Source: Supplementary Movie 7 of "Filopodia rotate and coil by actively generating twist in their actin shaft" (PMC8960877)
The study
The authors image filopodia, thin actin-rich protrusions of the cell surface, in several cell types, from mouse embryonic stem cells to differentiated and cancer cells. They combine live fluorescence imaging, optical tweezers, silencing of motor proteins and physical modelling to study how filopodia and the actin shaft inside them behave.

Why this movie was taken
Most cells in the study were transfected with fluorescent Lifeact to show F-actin. Here Hepa 1-6 mouse hepatocytes were instead incubated with SiR-actin, a membrane-permeable dye that binds F-actin in living cells, as a check for artefacts of the transfected marker and as an example of a differentiated cell type. No gene silencing or other perturbation is described. Single panel; red is SiR-actin (F-actin). Total time 58 min over 143 frames (about 24 s per frame if evenly spaced, our calculation); no printed clock. Scale bar 10 µm. The caption says a white arrow marks the filopodia of interest; it is not visible in the first and last frames. Whether frames are single planes or projections is not stated.

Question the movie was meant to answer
How do the filopodia of these cells behave over about an hour when F-actin is labelled with a dye?

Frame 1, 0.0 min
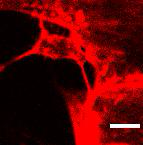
These Hepa 1-6 hepatocytes shape their edges with F-actin: a contractile cortex under the membrane, thicker bundles through the cell body, and filopodia, which are thin protrusions with a shaft of parallel filaments. From other work, filopodia lengthen when actin assembles at the tip faster than the shaft is drawn back towards the cell, and they can pull when attached, as flow and myosin activity load the shaft. Twisting and buckling of the shaft have also been described. SiR-actin reports filaments without an expressed marker, so the hour tests whether filopodia behave normally without Lifeact; the dye derives from jasplakinolide and can itself stabilise actin at high doses.

At the start, the cell margin appears to be held under tension. Actin-rich edges curve inward between anchoring points, as expected when a contractile cortex pulls between adhesions. A tapering process reaches about 12 µm over cell-free space, and a thin, straight strand about 9 µm long bridges a gap to a dense actin bundle, suggesting that both its ends are attached. Whether these are filopodia, retraction fibres or contacts between neighbouring cells cannot be told from one frame; growth, bending or retraction would help decide. The signal is saturated in the thick bundles, hiding their internal organisation.

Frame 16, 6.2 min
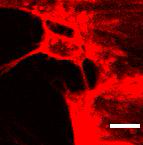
The lower cell sweeps a faint filopodium towards the bridge while the upper cell's edges remodel under tension. A thin shaft already leans outward from the corner of the lower bundle in the first frames, about 45° from upright. It swings to within about 10° of upright by 4-5 min, its SiR-actin signal strengthening, so it pivots rather than newly emerging. A second faint limb leans outward from the same corner from 3.3 min and is distinct by 5-6 min; it could be a second filopodium or the bent outer part of the first.

The concave margin at the base of the long process moves inward by roughly 1-1.5 µm, mostly late in the interval, and the elongated opening behind it starts to narrow. Local actomyosin contraction probably explains this, though myosin is not labelled.

The bridging strand stays straight and connected at both ends as the gap beside it widens, supporting the idea that it is tethered. Its SiR-actin signal falls by about half by 4 min and begins to recover by 6 min, so it may have lost filaments briefly or tilted partly out of the plane. It shows no buckling. The long process now splays distally into strands; it runs out of view, so its earlier 12 µm length was only a minimum.

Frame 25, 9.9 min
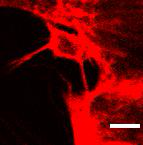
The lobe carrying the long process is contracting and drawing its protrusion along with it. The base of the process moves about 3 µm inward, roughly 2 µm of it by 7.4 min and then more slowly, while the slit behind the lobe narrows by nearly half and its dim centre compacts. The frayed distal end comes into view by about 8 min, yet some 14 µm of process remains, nearly straight. Much of this is therefore retrieval of a whole process, probably after its distal attachment slipped or released, rather than shaft disassembly.

The lower cell's filopodium makes another sweep. At 7.0-7.8 min its shaft leans outward at about 45°, its faint outer part reaching some 12 µm towards the long process. By 8.6-9.9 min the basal part stands within about 15° of upright again, with an angled continuation and about 7 µm traceable. Repeated movement through the same sector suggests pivoting or rotation at the base rather than growth alone; two filopodia taking turns in the focal plane would look similar.

The bridging strand stays straight, regains SiR-actin signal and lengthens slightly to about 9-10 µm, so its earlier fading was reversible and does not indicate progressive filament loss. From 9.0 min, spikes about 2 µm long appear beside the strand's upper anchor, probably new filopodia.

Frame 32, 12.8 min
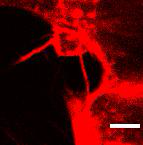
Part of the lobe's lower edge lets go and recoils. Between 11.9 and 12.3 min it jumps up by up to about 1.5 µm beside the bridge, in a change largely confined to the lobe, and keeps withdrawing to 12.8 min. A local adhesion probably released under cortical tension. The lobe also tows the long process inward almost intact: base and tip both move about 1-2 µm and some 14 µm remains, so retrieval still dominates over shaft disassembly. Its splayed end gathers into a single taper by 12.3 min, perhaps as separate strands zipped together. The slit behind the lobe nearly closes, and a fine side filament about 4 µm long becomes clear near the process base by 11.5 min.

The bridging strand lengthens from roughly 9.5 to 12 µm, more than half of it in the step at 12.3 min, yet keeps its SiR-actin signal. It is therefore probably gaining filaments, being freed along its upper end or peeling from its anchors rather than simply thinning under stretch.

The lower filopodium forms a faint arc of about 12 µm at 10.3-11.5 min. A fainter limb runs on its outer side, and at 11.9 min the two look like an arch, so the shaft may have bent right over, though two overlapping filopodia would look alike. Both fade by 12.8 min, through retraction or by leaving the focal plane.

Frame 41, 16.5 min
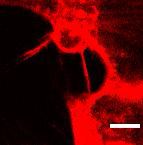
The contracting lobe now rounds up, and inward towing of the long process has largely stalled. Between 12.8 and 14.8 min the lobe's angular lower edge becomes a smooth curve and rises about 1 µm, more at its outer corner, while the remaining slit behind it closes. A corner probably lost its adhesion, letting cortical tension smooth the edge.

A very faint filament hangs between the former corner and the lower cell. Its upper part shifts by roughly 1.5-2 µm along the lobe's edge towards the bridge by 16.5 min. This sideways movement argues against a fixed retraction fibre and suits a mobile filopodium, perhaps the earlier lower arc; a contact being carried by the rounding edge is also possible.

The long process still measures about 13 µm. It bends slightly near its base at 14-15 min, then straightens, and its shaft separates into two strands by 16.5 min. It is therefore probably a loose bundle whose members can zip and part.

The bridging strand gains a last 1 µm by 13.6 min and then stays near 13 µm with steady SiR-actin signal as the gap beside it keeps opening. It keeps a slight bow of about half a micrometre, so it is nearly straight but shows no clear tightening.

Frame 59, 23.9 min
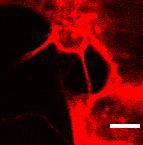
The lobe has stopped rounding and is being reshaped by tension. From 17.7 min its smooth lower edge straightens between two corners, and the bridging strand's upper anchor is drawn into a tapered cone as the gap beside it keeps opening. The strand stays attached at about 12-13 µm, so it probably bears load. Actin inside the lobe becomes patchier and its rim thinner, suggesting cortical relaxation or redistribution, although focus may contribute.

The very faint filament beneath the other corner is clearest at 18-19 min, having moved another micrometre towards the bridge, and then fades. From 22.6 min a broader faint shaft rises from the lower cell's corner, tilting slightly outward by 23.9 min. A fixed second tether would not be expected to move like this, so swaying filopodia are more likely, though whether it is one shaft or several is unresolved.

The long process's base stays nearly still. Its distal strands remain splayed, one kinking at 21.0-21.4 min, then gather into one shaft by 22.6 min, supporting reversible zipping. Its visible length stays at roughly 12-13 µm.

A 2-3 µm spike beside the strand is clearest at 17.3-18.1 min and almost gone by 18.9 min, probably a transient filopodium. The faint curved filament, over 20 µm long, that appears across the lower cell-free space at 21.4 min more likely entered focus than grew, since traces were already visible there.

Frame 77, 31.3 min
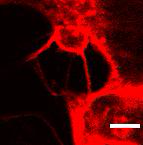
The lower cell's filopodium is now the most dynamic structure, bending and swinging outward while the bridge and lobe hold nearly steady. Its shaft leans progressively outward to 25.5 min, and its SiR-actin signal concentrates into a bent segment of about 3-4 µm by 26.3 min. At 27.1 min the shaft forms an arch whose outer limb appears to turn back alongside the cell, and at 27.6-28.4 min only a short bright hook remains. From 28.8 min a shaft about 13 µm long runs from the hook towards the distal part of the long process, sharply bent near its base as the basal segment rotates almost flat against the gap. Over some 6 min the base thus turns outward by about 50°. Curling followed by reappearance in a new direction fits a shaft swinging or rotating through the focal plane, with twisting or buckling near its base. The bright hook could be shaft seen partly end-on or locally condensed actin. The abrupt length gain more likely reflects the shaft entering focus than growth, and contact with the process is unproven.

A second faint filament, roughly 10 µm long, becomes clearer and more upright beside the bridge, which remains attached at about 12 µm. The lobe rounds its lower edge again and its actin rim sharpens, suggesting renewed cortical tension. The long process's visible length falls by about 1 µm, to 11-12 µm, so slow retraction is possible.

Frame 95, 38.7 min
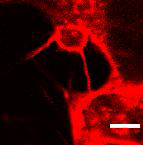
The lower cell draws in the curled base of its filopodium and swings it back towards the lobe. The bright base moves about 4 µm toward the cell's edge, more than half of it within a minute at 33.3-34.1 min, and then slows, leaving a 2-3 µm actin-rich segment against the margin. The sharp bend opens at 33.3-33.7 min as the shaft straightens, but a steep bright base and a flatter, fainter outer part are again visible at 34.6-36 min before the shaft looks nearly straight at 38.7 min, about 14 µm long and still pointing towards the distal part of the long process. Inward flow or myosin pulling with the far end held could move the base; rotation of a bent shaft could too, and would also explain the returning bend. Neither flow nor attachment is resolved.

From 38.3 min a third faint filament, about 7-8 µm long, appears beside the same cell further from the lobe, probably another filopodium swinging into the plane.

The second filament dims along its outer part from 37.8 min, leaving a brighter base of about 3-4 µm at 38.7 min. Fading along the shaft suggests it left the focal plane rather than shortened from its tip. The long curved filament across the lower space also fades.

The bridge stays attached and the lobe keeps its rounded rim. The long process holds at 11-12 µm, so my suggestion of slow retraction gains no support.

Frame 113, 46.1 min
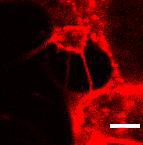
The lower cell's filopodium swings away from the long process until it stands across the gap to the lobe. It turns from about 45° off upright at 38.7 min to nearly upright by 41.1 min, more than 15° per minute, with stronger SiR-actin signal, and meets the second filament, which starts from nearly the same base. At 42.0-42.8 min the two shafts run together above and part below, like a narrow loop, and the actin-rich hook disappears. They may have crossed, wound round each other or only overlapped in projection, so which is which cannot be followed through this meeting. From 43.6 min one upright, slightly bowed filament of about 12 µm remains clear, and by 45-46 min a fainter shaft leans outward again at about 40-45° from the same base. The meeting was therefore brief or was followed by separation. Pivoting or rotation at the base would explain the sweep. The upright span looks like a second tether, though contact with the lobe is unproven.

The third, more distant filament, about 8-10 µm long, changes angle and curvature from frame to frame, so this mobility is not confined to one filopodium.

The lobe turns angular again, mostly after 43.6 min: its lower edge straightens and its outer corner shifts about 1-2 µm towards the long process, suggesting redistributed tension. The bridge holds at about 12 µm, and the process dims to less than half its signal but stays about 11 µm long.

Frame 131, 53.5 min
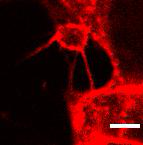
The lower cell's two filopodia come together from their shared base until they look like a single, thicker shaft. The leaning one strengthens by 48.5 min as a shaft about 12 µm long, ending freely below the long process and short of the lobe. It sweeps inward by roughly 4 µm at its outer part between 49 and 50.6 min, slips back about 2 µm at 51.0 min, and then jumps in again at 52.7 min. The pair forms a Y on a common stem of about 4-5 µm by 51.0 min, and between 52.2 and 53.5 min the fork rises to roughly 9 µm, leaving a free arm of about 2 µm. Pivoting or rotation of the base would carry the shaft in; sideways adhesion between membranes could then hold it, though overlap in projection is not excluded and whether the actin cores merge is unresolved. Elsewhere, laterally moving filopodia collide and fuse (PMC2910478).

The whole upright filament shifts about 2 µm towards the bridge, its base as well as its upper end, so neither end is firmly fixed. The bridge holds at about 12 µm. The lobe rounds again and its outer corner retreats 1-2 µm, consistent with renewed cortical tension, while the long process straightens and sharpens at 11-12 µm.

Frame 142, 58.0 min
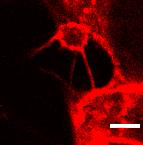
The lower cell's paired filopodia come apart again, and the freed one sweeps outward away from the lobe. They look like a single shaft to 54.7 min, a fork shows at 55.1 min, and by 55.5 min a curved arm diverges about 4 µm above the margin. It pauses there to 56.8 min, then the fork drops closer to the base as the arm straightens and swings down to roughly 30° above horizontal, faintly visible for about 12 µm at 58.0 min. Elastic recoil, or rotation at the base carrying the shaft on, could peel weakly adhering shafts apart; simple overlap in projection remains possible. Either way, the shafts had not fused permanently.

The upright filament stays straight toward the lobe, and the bridge holds at about 12 µm, consistent with stable attachment of the bridge. The long process's visible tip withdraws by about 1 µm. Inside the lower cell, short actin bundles change between bars and patches from frame to frame, so the internal actin may still be remodelling, though noise and focus could produce much of this.

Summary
These hepatocytes pull on their F-actin-rich edges while mobile filopodia and a tether span the spaces between them. From 0 to 13 min the upper lobe contracts and tows its long process inward nearly intact, suggesting that a distal attachment slipped. At about 12.3 min the lobe's lower edge recoils suddenly. The bridging strand lengthens from about 8-9 to 13 µm by 14 min, then stays at about 12-13 µm to 58 min while the gap beside it widens, as expected of a tether attached at both ends. From 14 min the lobe alternates between rounded and angular, probably as cortical tension and anchorage shift.

The lower cell's faint filopodia are the most mobile, and they sway throughout. A shaft sweeps towards the lobe at 0-5 and 7-10 min, curls and swings outward at 23-33 min, sweeps back by 41 min, and one leans out and in again at 46-53 min before parting outward by 58 min. Rotation or pivoting at the base fits these repeated sweeps, but the drive is not seen: myosin, membrane and adhesions are unlabelled.

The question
With SiR-actin, filopodia sweep repeatedly from a nearly fixed base, bend, curl, pair and separate over minutes, while the bridge stays nearly straight. Sweeps take about 3-10 min. Swinging into hooks and arches, fading, and returning in another direction are what a shaft rotating around a cone would show in a narrow focal plane. Rotation is therefore the best reading, and filopodia of neuronal growth cones do rotate while retracting (PMC5736583). The flat view cannot give a handedness or exclude back-and-forth swinging, and spinning of the shaft about its own axis is unresolved. Curling fits twisting or buckling near the base. Tip growth is not clearly shown, since abrupt length changes could be shafts crossing the plane.

Such mobility is therefore visible without transfected Lifeact, although with no Lifeact comparison here this does not exclude subtler marker effects, or effects of SiR-actin itself. Some structures may be retraction fibres.

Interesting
1. The bridge lengthens by about 4 µm before 14 min without lasting loss of F-actin signal, partly in one step when the lobe recoils. It may gain filaments, be freed along its upper end or peel from its anchors. I am confident of the lengthening, not of its cause. Photobleaching marks on the shaft, with a membrane label, would separate these.

2. Neighbouring shafts seem to zip and unzip, in the long process (12-23 min) and in the lower pair (41-46 and 48-58 min). This could reflect weak membrane adhesion between shafts brought together by rotation. Confidence is moderate, since overlap in projection could mimic it. Fast volumetric imaging with membrane and actin labels would show the true path, its handedness and contact; blocking candidate adhesion molecules would then test zipping.

3. The lower cell's dense actin column dims by about 30%, mainly after 24 min and much as the whole field does, while the patchy cell interior beside it brightens by over a third. Actin may be redistributing, or the cell's height in the focal plane may be changing. Confidence is low, because focus drift, bleaching and early saturation contribute. Unsaturated z-stacks with labelled myosin II, with and without myosin inhibition, would help.

